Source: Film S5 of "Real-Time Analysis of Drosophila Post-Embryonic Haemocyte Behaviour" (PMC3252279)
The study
The authors take haemocytes (blood cells) out of Drosophila larvae and white pre-pupae, let them spread on coated glass for 1 h at 25°C, and film their shape, membrane activity and movement ex vivo. They also test loss-of-function mutants of the Rho-family GTPases Cdc42, Rac1 and Rac2.

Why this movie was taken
It is the Rac1 example of the mutant set. The cells are from white pre-pupae carrying the loss-of-function allele Rac1[J11] (homozygous, according to the text), on 0.2% gelatine with no directional cue added. Single panel, phase contrast, 63× oil objective; no fluorescent marker, so grey levels are not a reporter. The paper describes these cells as a centroid region (nucleus and cytoplasm) surrounded by a spread plasma-membrane region. The caption speaks of one cropped haemocyte; parts of other cells are also in view. Stated interval is 15 s per frame; the caption says 80 frames but the file has 50, so total duration is unsure. No clock or scale bar is visible in the frames supplied, and the scale is unsure.

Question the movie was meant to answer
How do the membrane and the position of a pre-pupal haemocyte behave over time when Rac1 function is lost?

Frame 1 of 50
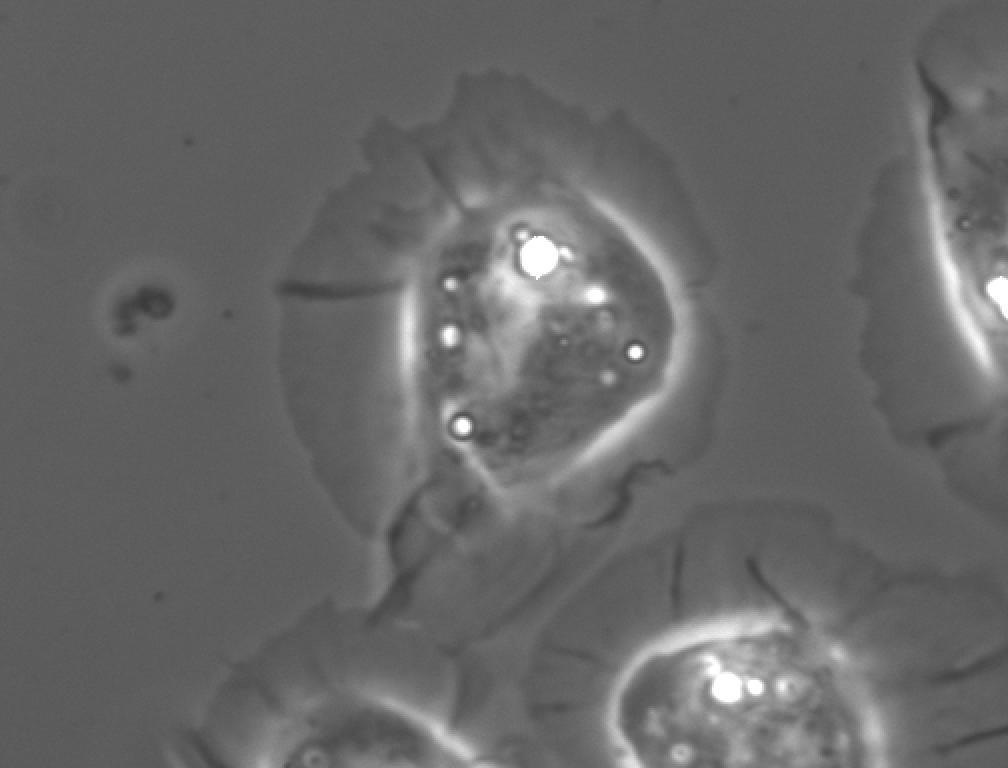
This is a larval blood cell, probably a plasmatocyte, the macrophage-like haemocyte that patrols, engulfs debris and, around pupariation, becomes more migratory. A thick centroid holding the nucleus and organelles sits within a thin skirt of plasma membrane. In such cells, branched actin polymerisation pushes the skirt's rim outward, while adhesion and myosin contraction hold it or pull it back; the body moves only if these forces become unequal around the cell. Rac GTPases normally promote the branched actin through SCAR/WAVE and Arp2/3, so the experiment asks how the membrane and cell position behave without Rac1 function.

At the start the mutant cell is well spread, with a lamella around most of the centroid. Rac1 is therefore not indispensable for making a lamella. Fibroblasts without detectable Rac spread but lack lamellipodia, and either of the other Rac proteins restores them (PMC3817791), so Rac2 or Mtl probably substitutes here. That is a guess: in the larval response to wasp eggs, Rac1 and Rac2 are not redundant (PMC3095607). The rim is smooth in places and notched in others, suggesting uneven protrusion or retraction. Dark radial lines across the lamella are probably actin-rich ribs or membrane folds. Phase-bright, round inclusions in the centroid are probably vesicles or lipid droplets. On the side facing its neighbours, the lamella is creased and appears to touch or overlap theirs, which could constrain movement. No front is obvious, and one frame cannot reveal motion.

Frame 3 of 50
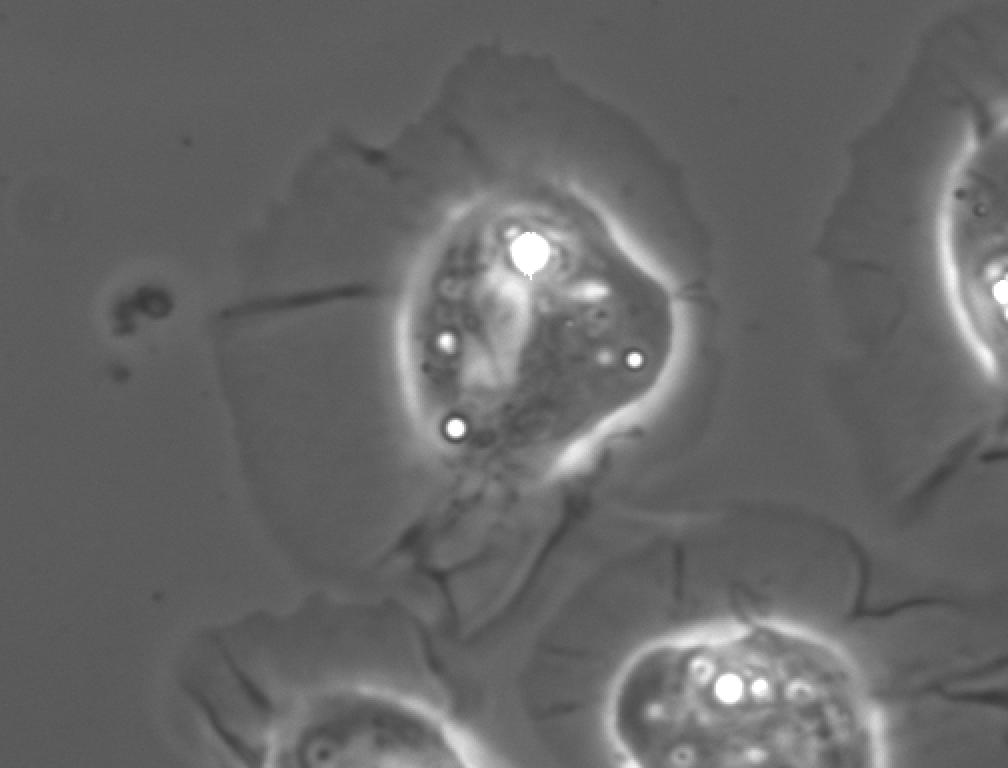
Without Rac1, the cell still pushes its membrane out quickly. In about 30 s by the stated interval, the lamella widens by roughly a fifth of the centroid's width on the side away from its neighbours, and the upper rim also advances. The rim facing the right-hand neighbour hardly moves, so protrusion is polarised without an added cue. Actin polymerisation probably drives it, with Rac2 or Mtl activating SCAR/Arp2/3 or residual Rac1 activity contributing.

The centroid rounds out slightly behind the advancing membrane, but its inclusions shift only a little; the cell is extending rather than clearly migrating. The long radial rib moves outward with the rim and its inner end withdraws from the centroid, so it is carried by the lamella rather than anchored in place. At the contact with the lower neighbours, folds rearrange and the centroid border loses its sharp edge, probably as membrane buckles or cytoplasm thins there. The right-hand neighbour's lamella also advances, so this activity is not unique to one cell.

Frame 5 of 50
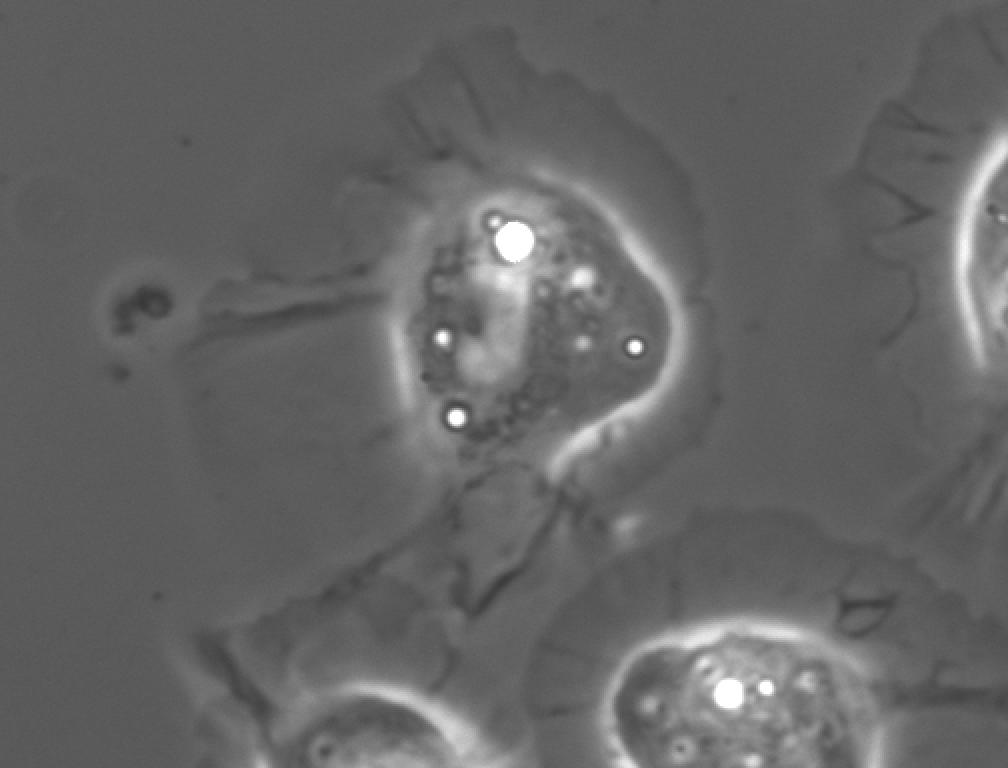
The Rac1-mutant cell is extending and folding its membrane at the same time in different sectors, with little net travel. Opposite its right-hand neighbour, the lamella creeps outward by roughly another tenth of the centroid's width, so actin-driven protrusion persists. Between this sector and the upper lobe, the rim loses its clear outline and new dark folds appear near the centroid, probably because membrane is slackening or pulling in. The long rib now has a second line beside it and reaches from rim to centroid, so my earlier view that it was simply carried outward is too simple.

The inclusions shift together slightly toward the upper lobe, suggesting a small displacement of the cell body, and the dent in the centroid smooths out. Below, a scalloped lamellar edge now lies closer to the centroid, probably a neighbour's membrane overlapping this cell's.

The right-hand neighbour reverses: folds form inside its lamella, then much of its rim withdraws toward them, suggesting that loss of adhesion or local contraction follows buckling.

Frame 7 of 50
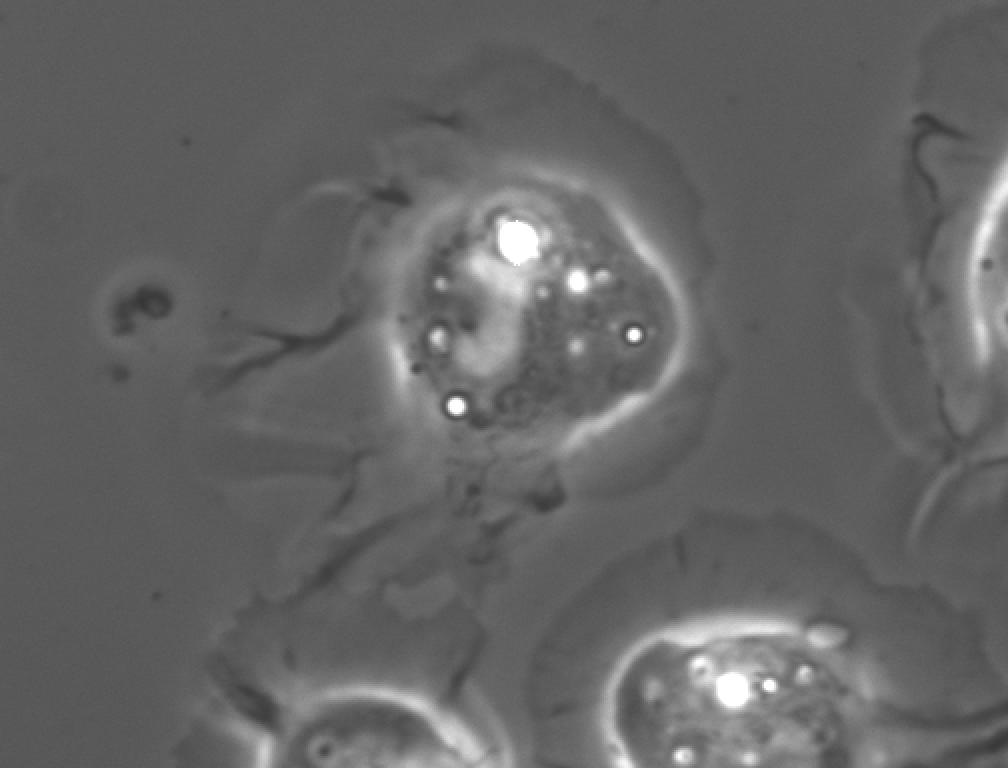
The mutant cell's away-facing sector switches from spreading to folding, so its earlier protrusion was not a lasting front. The paired ribs converge into one branched fold, others form above and below, and a bright arc suggests lifted membrane. Slack, poorly attached lamella probably buckles as contraction gathers it inward. The opposite rim stays spread.

Below, the web of folds collapses into a compact clump against the centroid, whose pointed corner draws in. Lower and flank inclusions shift upward while the largest barely moves, so the cell body is rounding up, probably by local release and contraction, rather than migrating.

The right-hand neighbour's folds join along its withdrawn rim, yet lower down a thin sheet then advances beyond them: retraction and renewed protrusion can follow within seconds. In the lower-right neighbour, a looped fold rounds up, moves inward and becomes a bright oval at the centroid edge. This suggests a ruffle closing around fluid, as in macropinocytosis, though uptake is not demonstrated.

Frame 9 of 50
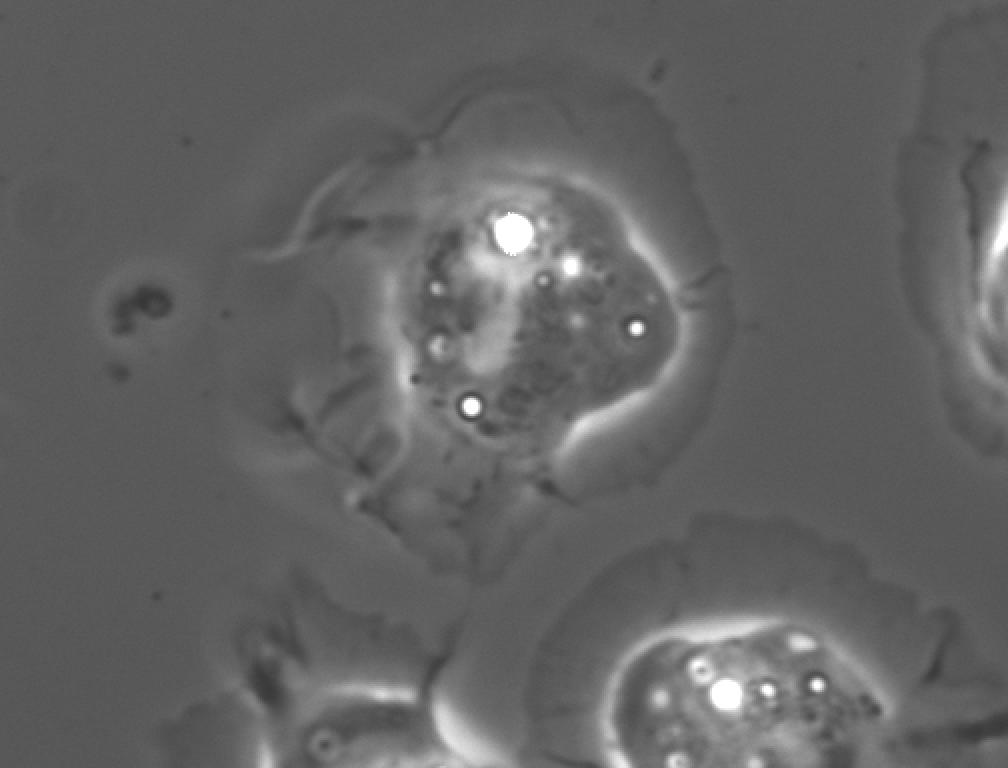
The mutant cell and its lower-left neighbour come apart, each pulling its membrane back. Their overlapping sheets divide into a pointed lamella under this cell and a ragged, folded edge on the neighbour. A faint strand between them is probably a last adhesion or retraction fibre. Contact may have triggered the withdrawal, but both cells also fold where they touch nothing.

On the away-facing side, the branched fold first shows a bright, curled flap at its outer end, then shrinks to short creases nearer the centroid. Buckled membrane is therefore being gathered inward. The opposite rim creeps outward slightly while small radial folds form behind it. Inclusions shift unevenly and slightly, so the cell body remodels without clear migration.

The right-hand neighbour's thin lower sheet collapses, then a smooth lamella spreads beyond the retreating folds, so recovery is quick. In the lower-right neighbour, the bright oval moves into the centroid and shrinks, strengthening the case for macropinocytosis, though not proving uptake.

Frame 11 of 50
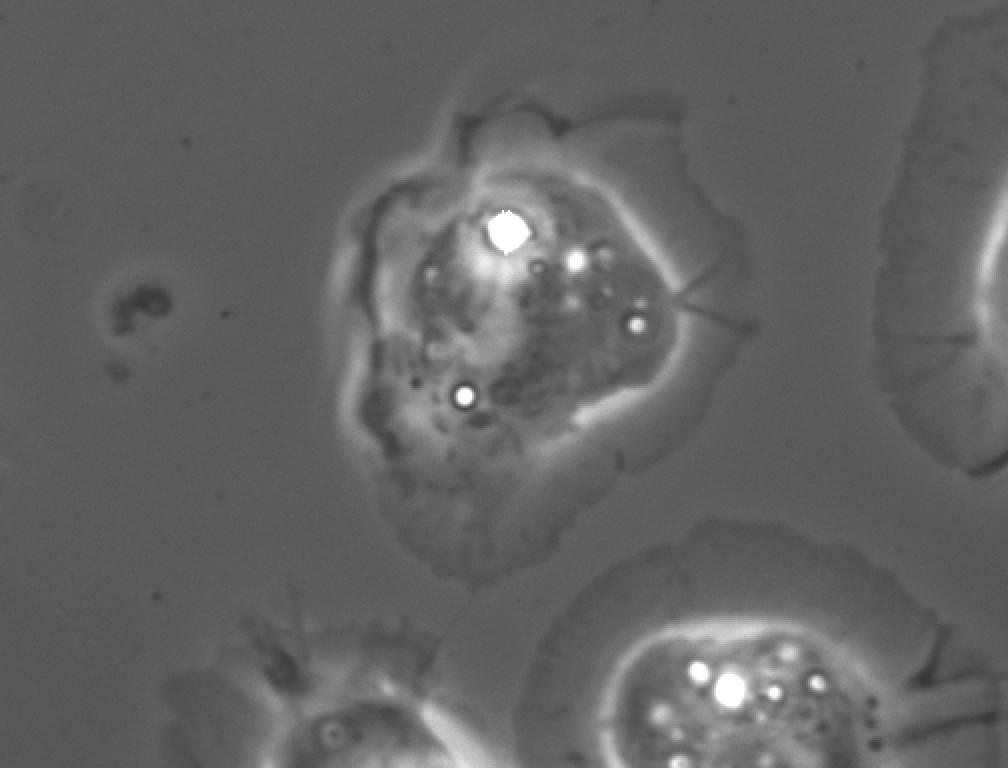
The mutant cell's away-facing lamella gives way. Folds that stood apart now link within one frame interval into one thick, dark-and-bright ridge beside the cell body, as the sheet's outer limit moves in by roughly a third of the centroid's width; the ridge then compacts more slowly. The outer membrane was already blurred and curled before this step, so it had probably begun to lift off the glass. This fits progressive loss of adhesion, finished by elastic or myosin-driven recoil, better than a single snap. A faint veil still stands outside the ridge. The upper rim also folds inward, leaving notches and corners that suggest uneven release.

Toward the right-hand neighbour, the rim instead advances to a point as two ribs lengthen from the centroid's tip. The cell is now clearly lopsided, yet its inclusions shift only slightly and unevenly, so this asymmetry has not become travel.

The right-hand neighbour re-spreads a broad, smooth sheet as its folds clear. The lower-left neighbour shrinks back further, exposing fine spikes that are probably retraction fibres. In the lower-right neighbour, the former oval persists as a round, phase-bright body inside the centroid, which further favours macropinocytosis without proving it.

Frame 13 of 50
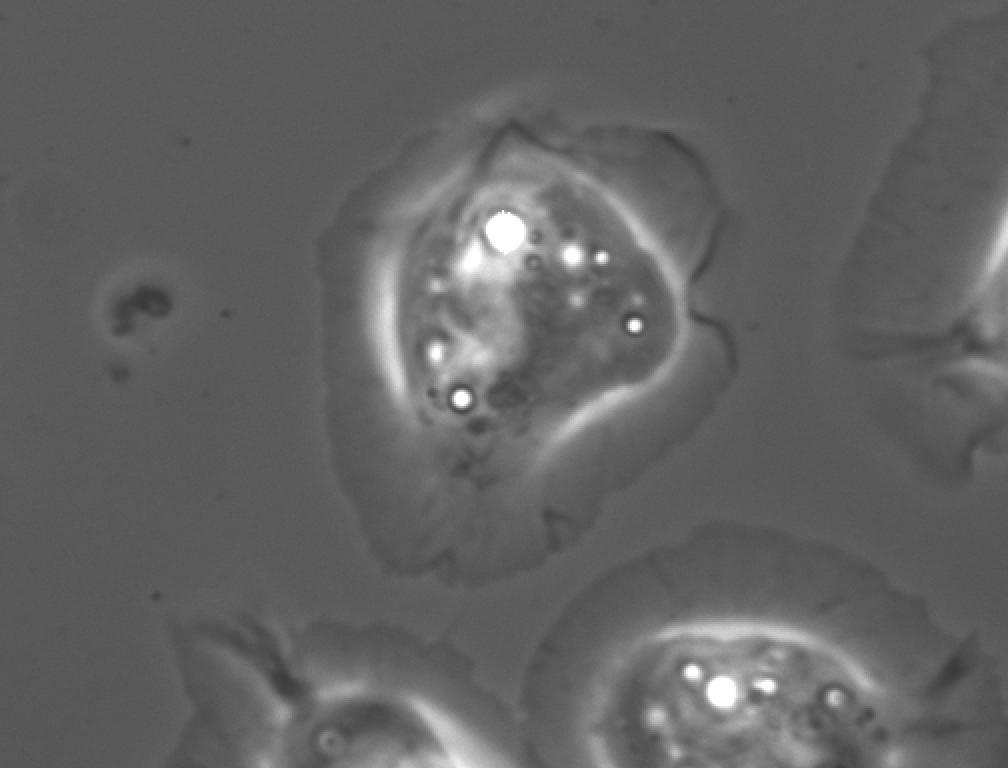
The mutant cell reverses its asymmetry, rebuilding the collapsed side while losing membrane opposite. The thick ridge thins and merges into the centroid border, and a smooth lamella emerges beyond it. Most of this sheet appears within one frame interval, reaching roughly a quarter of the centroid's width. Such rapid recovery suggests that the actin machinery survived the collapse, with Rac2 or Mtl probably driving assembly; spreading of stored, folded membrane could also contribute.

Toward the right-hand neighbour, the sheet between the two ribs abruptly withdraws to the centroid's tip, leaving a notch flanked by lobes with dark, curled edges. The ribs therefore mark a weak seam here, more like early folds than stiff supports. The inclusions barely move, so protrusion and collapse shift around the cell without producing travel.

The right-hand neighbour likewise advances its upper rim toward this cell while its lower sheet folds. The lower-left neighbour re-spreads, largely covering its exposed spikes.

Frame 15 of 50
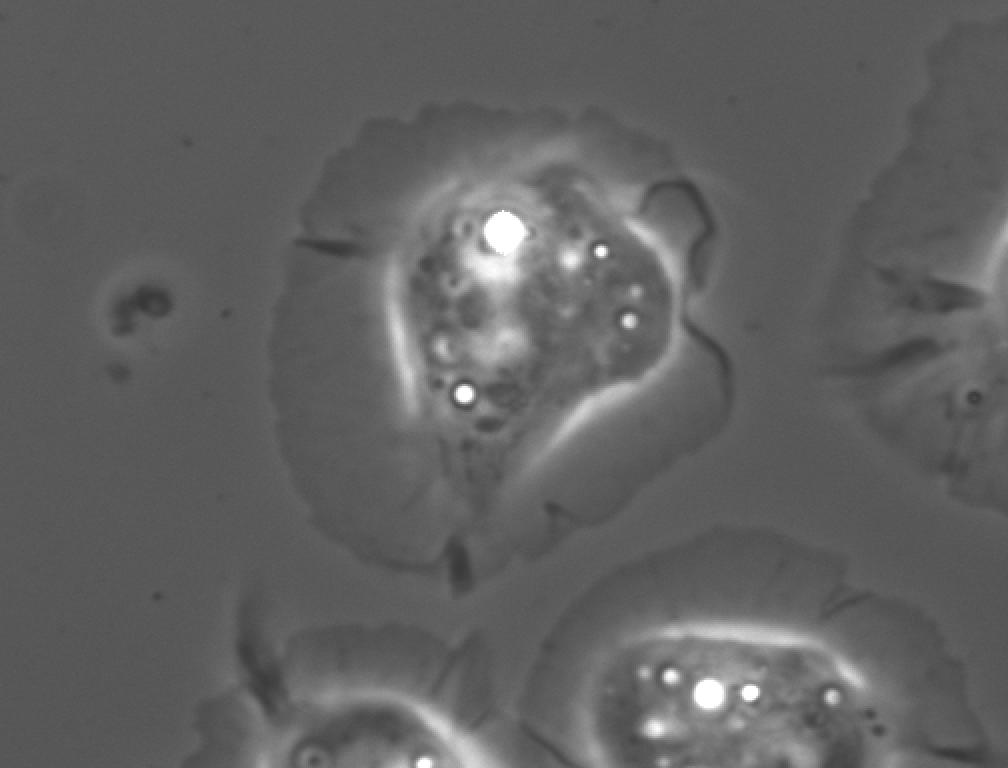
The mutant cell re-spreads its away-facing side and extends a scalloped lamella over the upper pole, replacing the peaked fold there. The side sheet gains about a sixth of the centroid's width, in roughly equal steps over both frame intervals. Such steady growth fits continuing actin assembly better than the release of stored membrane alone, and shows that Rac1 loss does not prevent repeated protrusion.

New dark wedges grow from small notches between lobes at the upper side and lower pole. Neighbouring sectors probably advance separately and squeeze membrane upward where they meet, so at least some radial folds form during spreading, not only before collapse.

Toward the right-hand neighbour, the upper lobe instead shrinks to a small flap with a curled edge. The fading halo at the upper pole suggests the cell body is flattening there, but the largest inclusions barely move, so the cell remains almost stationary.

The right-hand neighbour also re-spreads its lower sheet, leaving two radial folds.

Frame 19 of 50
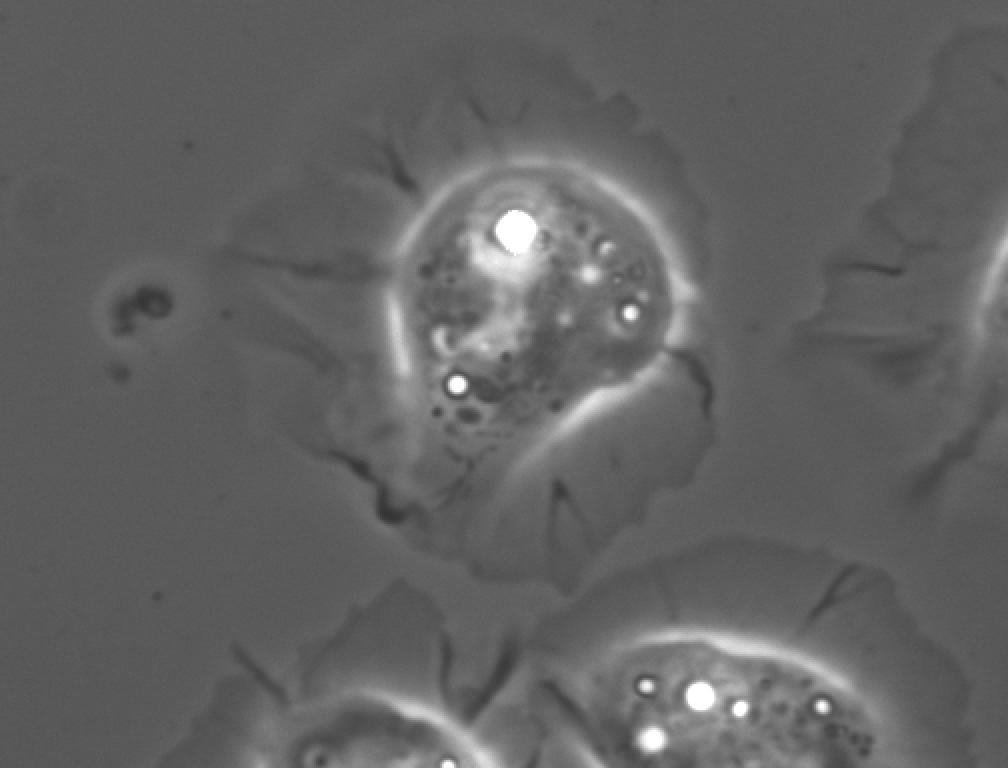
The Rac1-mutant cell keeps feeding its upper and away-facing sheets while a sector between them and the lower pole collapses. Over about a minute by the stated interval, the upper rim advances steadily by roughly a quarter of the centroid's width and the away-facing rim by about a fifth. Their fading contrast suggests very thin lamella. Sustained growth this large points to continuing actin assembly, probably through Rac2 or Mtl.

The away-facing fold lengthens as the sheet expands and others form beside it, supporting the idea that spreading itself can create folds. At the lower pole, the dark wedge becomes a curled edge, loops inward, then compacts into a crease, so retraction there proceeds by folding.

Toward the right-hand neighbour, the small flap shrinks into the centroid border before fresh lamella covers most of its place. The centroid loses its corner and rounds up, and its upper halo sharpens, so the flattening I inferred was transient. Inclusions shift slightly in different directions: still no clear migration.

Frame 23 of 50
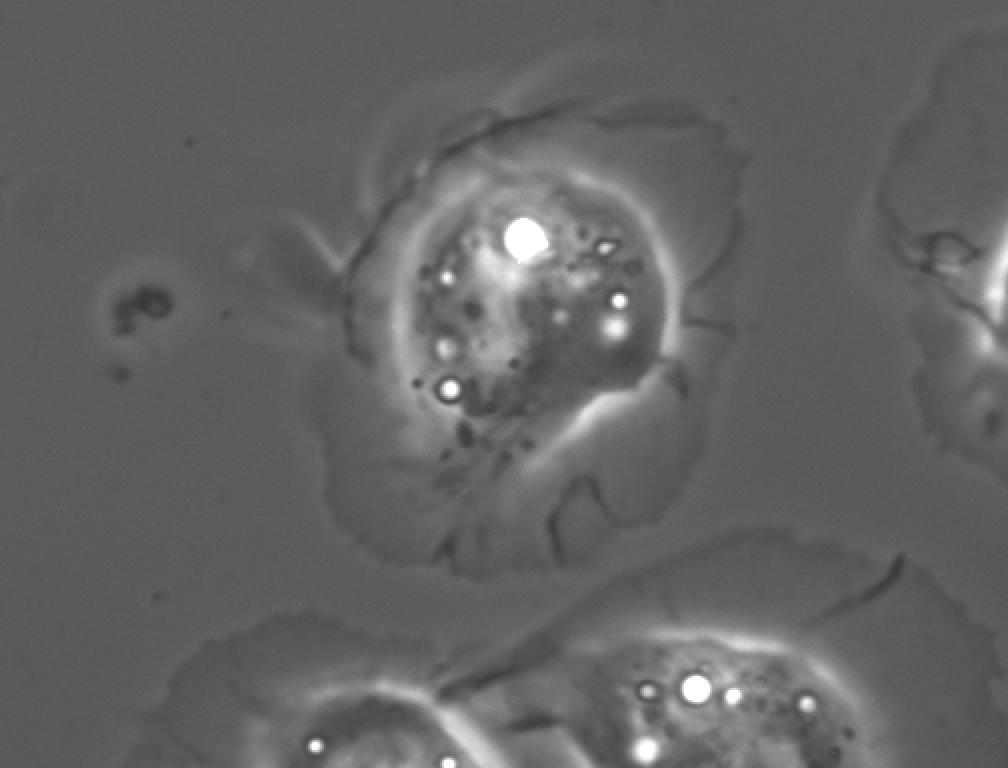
The mutant cell again loses the sheets it had just built, and the site of spreading shifts around its rim. The upper and away-facing lamella folds first into separate curls and a bundle of ribs. Over about a minute by the stated interval, these join into one arc-shaped ridge hugging the centroid. Blurred veils outside the ridge are probably peeled membrane standing above the glass. As in the first collapse, separate folds form before they link, which again fits progressive detachment under contraction.

Meanwhile, the sector toward the lower pole that had creased re-spreads smoothly, and the lobe facing the right-hand neighbour advances between new folds. Without Rac1, protrusion clearly restarts, but no sector stays dominant. Individual inclusions shift in different directions, so vesicles move inside a nearly stationary body.

The right-hand neighbour also gathers its membrane into folds, then re-spreads above and below them. The lower-left neighbour replaces its pointed lobe with a broad sheet.

